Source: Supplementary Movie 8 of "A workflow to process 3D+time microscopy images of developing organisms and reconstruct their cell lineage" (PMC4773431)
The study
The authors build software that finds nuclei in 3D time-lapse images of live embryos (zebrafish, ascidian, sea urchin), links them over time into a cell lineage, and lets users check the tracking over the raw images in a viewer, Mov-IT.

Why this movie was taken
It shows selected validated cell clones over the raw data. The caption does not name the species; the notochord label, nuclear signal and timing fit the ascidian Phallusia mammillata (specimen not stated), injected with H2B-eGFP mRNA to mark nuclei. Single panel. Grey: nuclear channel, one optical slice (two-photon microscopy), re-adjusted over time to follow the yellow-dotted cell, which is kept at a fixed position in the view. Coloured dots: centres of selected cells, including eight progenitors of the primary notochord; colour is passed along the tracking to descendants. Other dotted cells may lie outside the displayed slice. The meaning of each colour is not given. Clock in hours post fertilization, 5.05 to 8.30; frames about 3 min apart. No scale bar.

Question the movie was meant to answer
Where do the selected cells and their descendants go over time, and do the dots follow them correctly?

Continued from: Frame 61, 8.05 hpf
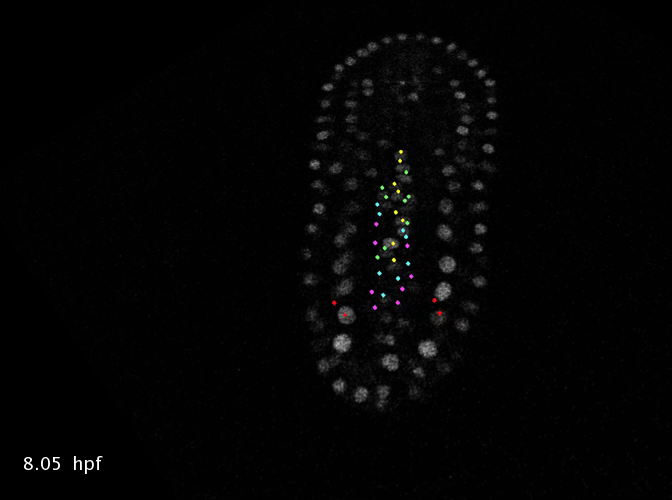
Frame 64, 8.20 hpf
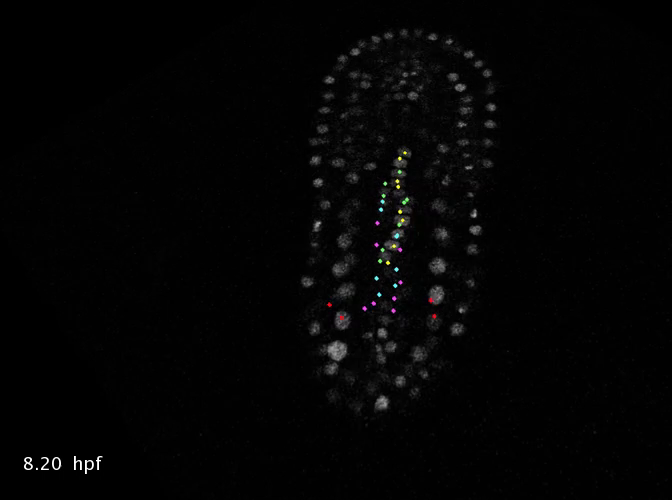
The notochord clone is narrowing again along much of its length, and its front half now approaches single file. Matching cells come about 20% closer at the front and 25–30% closer in the middle and mid-rear, fairly steadily over nine minutes. The large flanking nuclei close by about 8% and the red-dotted cells barely move, so most of this occurs within the clone. From the tip to just behind the reference cell, transversely oval nuclei form a slightly wavy stack, probably through intercalation. A second column of marks persists beside it, mostly off bright nuclei and so probably at another depth: this is not yet a complete rod.

Lengthening is only 1–5%, greater on one flank. At the rear of the other, one magenta cell slides back almost to its neighbour's level as that neighbour moves outward, so the end remains broad.

No marked cell visibly divides; two cyan marks now almost coincide. Several outer-layer nuclei, probably epidermal, become compact and bright, some in close pairs, suggesting mitosis there.

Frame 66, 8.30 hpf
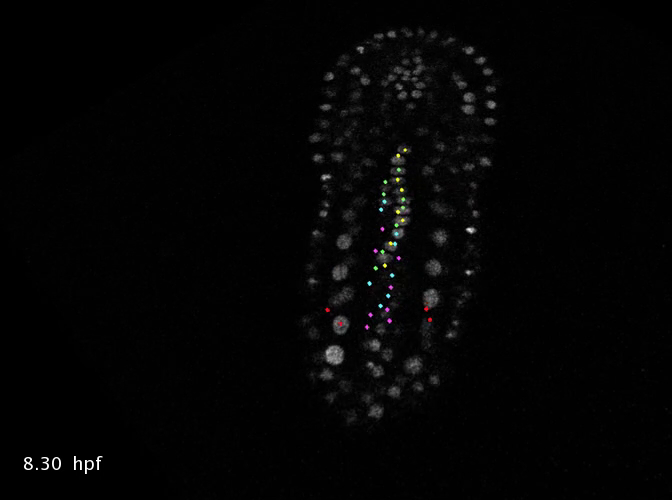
The notochord clone now lengthens strongly, mainly at its rear, as overlapping cells slide out along the axis. The foremost yellow and rearmost magenta cells move 8–14% farther apart, against about 3% for the embryo's outline. The rear flank's two magenta cells, recently almost level, slip steadily into line, so the broad end I described was transient. Midline nuclei behind the clone shift back too, farther than the large flanking nuclei, so axial tissue is probably extending together.

Pairs that nearly coincided (yellow, green, cyan) separate along the axis, and the transversely oval nuclei form a clearer stack. This fits intercalation towards one cell per level, although slight tilt and the tail's sideways swing may contribute and exaggerate the narrowing.

All 32 descendants are marked, eight per colour, with no mitosis visible among them. A second column persists beside the stack, so the rod is incomplete at the movie's end. Outer-layer nuclei still show compact, bar-like chromatin, suggesting continued epidermal division.

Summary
The notochord clone multiplies, then reshapes itself from a transverse arc into a narrow axial column. Its progenitors lie in an arc at 5.05 hpf. They condense their chromatin from about 5.45 and divide by 5.55, giving 16 cells. A staggered second round, about 6.55 to 6.95, plausibly gives 32; the reference cell is a metaphase bar at 6.55 and two sisters at 6.60. All 32 are marked by 7.40. No later mitosis is visible in the clone.

Convergence becomes clear at 7.10. By 7.50 the clone is about half its 6.95 width but little longer, so its edges probably fold inward and cells stack in depth. By 8.30 it is about a fifth of its 6.95 width and over one and a half times as long, while the embryo's outline lengthens by only about a fifth. Cells probably intercalate; in *Ciona* this uses mediolaterally biased protrusions coordinated by planar cell polarity (PMC4892338). Transversely oval nuclei form a near-single file at the front by 8.20, but a second column persists at 8.30. This stack would become the tail's stiffening rod.

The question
The movie shows clearly where the notochord clones go, but only partly whether the dots are correct. Clones move from an arc (5.05) through a broad arch (6.95) and a plate with straight flanks (7.50) to a midline column (7.80, 8.30). Each colour ends with eight descendants. Many marks sit on nuclei, especially along the anterior stack at 8.30. Marks often vanish over nuclei that persist and then return, sometimes in groups as the slice shifts, so the slice probably hides dots just behind it; these absences are not evidence of tracking failure or cell loss. Dots away from nuclei probably lie on the near side, where one slice cannot verify them. The red-dotted cells' identity remains unresolved.

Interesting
1. Convergence precedes extension: width halves between 6.95 and 7.50 while length hardly changes. The plate may mostly fold first, although in *Ciona* invagination and intercalation go on together (PMC2966392). I am moderately confident, because tilt affects both measurements. Full 3D positions with a membrane label, with and without myosin inhibition, would test it.

2. The clone extends with little change in anteroposterior order. Yellow and green clones already lie mostly anterior and cyan and magenta mostly posterior at 6.00, because the arc's lateral arms trail behind its midline. Mean positions along the axis, out of 32, are about 10 for yellow and 25 for magenta at both 7.40 and 8.30. Cells may therefore wedge between left and right neighbours without overtaking many others along the axis, so early position would largely set final position. I am fairly confident of the pattern, less of its cause. Comparing lineages across embryos and transplanting or ablating progenitors would test it.

3. The second division is staggered: inner-row cells lead, one flank ahead of the other, while outer-row and magenta cells lag. Position or lineage may set cycle length, perhaps delaying rearrangement at the edges. I am fairly confident of the stagger, less of any link to movement. Cell-cycle reporters could measure timing; locally delaying or advancing mitosis would test whether it affects convergence.

